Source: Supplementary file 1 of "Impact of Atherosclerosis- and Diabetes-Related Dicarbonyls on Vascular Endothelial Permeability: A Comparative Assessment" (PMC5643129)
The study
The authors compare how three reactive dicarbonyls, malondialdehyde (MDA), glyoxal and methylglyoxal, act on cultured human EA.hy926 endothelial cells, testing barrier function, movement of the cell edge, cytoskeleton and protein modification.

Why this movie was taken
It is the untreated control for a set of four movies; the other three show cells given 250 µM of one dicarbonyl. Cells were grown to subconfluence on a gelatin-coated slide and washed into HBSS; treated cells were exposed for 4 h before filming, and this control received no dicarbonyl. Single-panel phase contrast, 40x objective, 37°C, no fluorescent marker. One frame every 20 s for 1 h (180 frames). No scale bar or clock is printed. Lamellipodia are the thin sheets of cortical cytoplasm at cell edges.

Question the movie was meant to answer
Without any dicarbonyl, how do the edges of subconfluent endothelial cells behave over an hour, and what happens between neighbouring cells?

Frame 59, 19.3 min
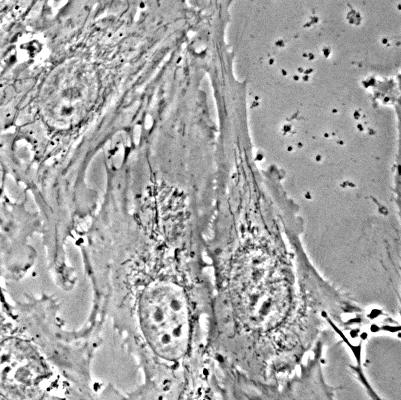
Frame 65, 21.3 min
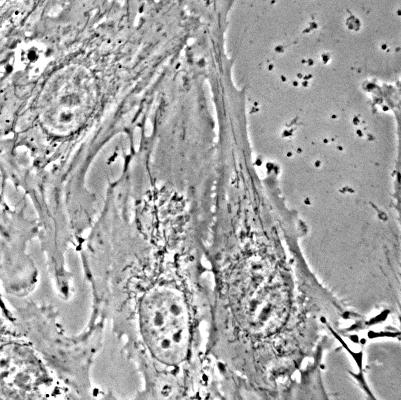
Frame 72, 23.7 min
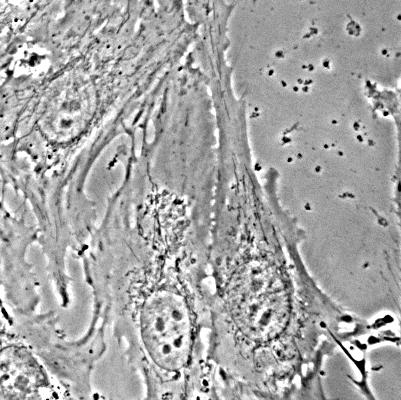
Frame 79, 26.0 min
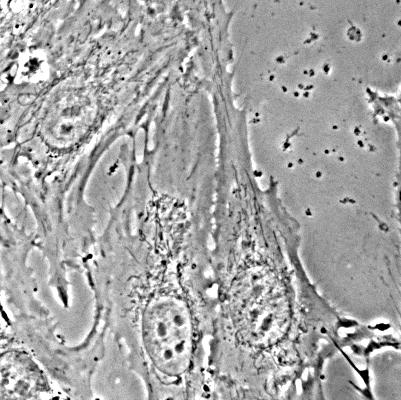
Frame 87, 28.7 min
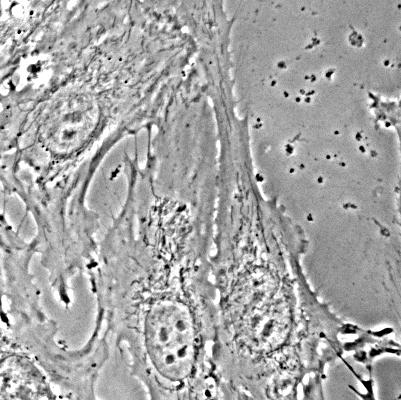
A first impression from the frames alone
Partitions fail in spatial order while the outermost hole closes. Seen: the partition next to the large opening is lost at 20-21 min, the next draws down into threads around 28 min, and the last tether is gone by about 38 min, so the opening grows stepwise up the border. In the close-ups the outermost slit narrows and is no longer clear at about 31 min instead of joining. Inference: load may pass to the next partition after each failure (serial unzipping), with a competing closure process setting the limit of the tear. Few events, one site.

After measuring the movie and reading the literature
Bridges between two cells break one after another
At one site in one untreated culture, two neighbouring bridges between endothelial cells stretched and broke about 17 minutes apart as a cell edge pulled back, while the outermost hole was filled in; two breaks are too few to tell whether the first caused the second.

The deciding tests are missing: tension was not measured, no bridge was cut, and there are only two failures at one site. With that limit, this is what the film shows.

In this untreated control, a row of holes lies between the upper-left cell and its neighbour, separated by thin cytoplasmic partitions. After removing the large stage drift, the first reader's events are mostly there. The partition beside the large opening comes apart at frames 58-62, about 19-20 min. The next is drawn into a thread by about frame 86 and breaks between frames 113 and 114, about 37.5 min. The outermost slit does not join: it fills from its far side and is gone by about frames 94-96.

Two corrections matter. The 'next' partition and the 'last tether' are one structure, so the sequence has two failures, and two fall in order half the time by chance. An earlier strand, one hole further along, had already broken up, and a lower partition vanished under an advancing lamellipodium. The opening grows stepwise, but strict spatial order is not established.

Does one break cause the next? The border retracted faster around both failures. A two-line fit puts the first speed-up at frame 54.5 near the first partition, before it parted, and at frame 61 beyond the second partition. However, the speed trace shows most of the near-side rise at the break itself, so the lead is weak. For the second break, three of three clean columns were already moving faster over the three frames before it. The second partition begins to fade as the first goes, which load transfer predicts and continuing stretch predicts too. Against a cascade, it then stays thread-like for about nine minutes while retraction slows, and after it breaks the next wall does not tear. A new lamellipodium starts close to the lost attachment and refills the apex. Debris appears at the site around both breaks; the chance of that could not be measured.

None of the three other movies gives a clear repeat: the MDA movie keeps a partition all hour, f3 has a fan too faint to order, and f4 offers no scorable row.

The source paper states that control cells retract and extend lamellipodia and make transient contacts; its Figure 3 shows this site without comment. Retraction leaving finger-like tethers is published, as is lamellipodial closure of gaps, and force passing to neighbouring adhesions has been modelled. I judge this a real but ordinary event; pulling by a retracting edge is the likeliest cause, and serial unzipping is possible but unproven.

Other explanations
1. Serial load transfer (unzipping), about 0.25. FOR: P2 contrast turns from rising to falling at frames 57-60, as P1 goes; the border beyond P2 accelerates at frame 61; most of the near-side speed rise also coincides with P1's loss. AGAINST: P2 survives 17 min; P3 does not fail after P2 and a ruffling sheet covers that side; an inner strand failed out of order. The P2 contrast rise before frame 57 is partly geometric, because the measuring box rides with the border over a dark wedge, so the turning point is uncertain.
2. Weakening with age or random failure of thin strands, about 0.15. FOR: two events only; with two partitions the observed order has a 1 in 2 chance; P2 broke after long plateau thinness. AGAINST: both failures came with faster retraction.
3. Contact by floating debris, about 0.08. FOR: a particle appears at frame 54-55 and sticks next to P1 from 56, just before P1 parts; an out-of-focus particle overlies the area at 114, the first frame with P2 broken (2 of 2 failures). AGAINST: P2 was already thinned and the border already faster before 114. The chance rate could not be measured, so this is not excluded.
4. Focus or drift artefact, about 0.02. The blurred frames are about 15-17, away from these events, and the breaks persist after drift correction.

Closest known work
NEAREST: PMC2845098 (opened at matched passages): discontinuous endothelial junctions appear as one border retracts relative to the other, leaving finger-like protrusions, and vanish when a border extends back over them, within minutes. Same: tethers left by retraction and closure by re-extension. Differs: HUVEC junction imaging; no serial failure order in the passages read.
PMC6497229 (opened at matched passages): model of endothelial gaps in which rupture of one adhesion complex raises force on neighbours. Same: the proposed load transfer along a border. Differs: simulated adhesion clusters, not micrometre-wide partitions followed one by one.
PMC4320108 (opened at matched passages): after thrombin, sudden centripetal retraction of edge and fibres as a gap opens, then closure by local lamellipodia. Same: retraction followed by lamellipodial filling. Differs: thrombin, GFP-actin, no row of partitions.
PMC7815704, PMC6119192, PMC5738342 (search openings only): junction-associated lamellipodia form new contacts.
LEFT AS NEW: only the timed description of two neighbouring partitions failing while the outer slit is filled, at one site.

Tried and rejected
Counting floating particles to test whether debris at frames 55 and 114 was chance: the detector fired on ordinary changes in 79 of 158 frames (73 and 43 in two free-substrate boxes), so it gives no answer. Border columns x=110, 116 and 122 lost the edge and were dropped; 125, 137 and 139 jump. My first reading, that retraction clearly leads both breaks, was narrowed: for P1 the speed trace does not separate lead from coincidence. Thresholded slit area could not separate slits B and C, so closure timing is by eye. Upper-left cell body movement was under 0.4 px/min, so a whole-cell shift does not explain the retraction. Failure order in f3 was too faint to score. Searches for a published serial failure of endothelial partitions found none.

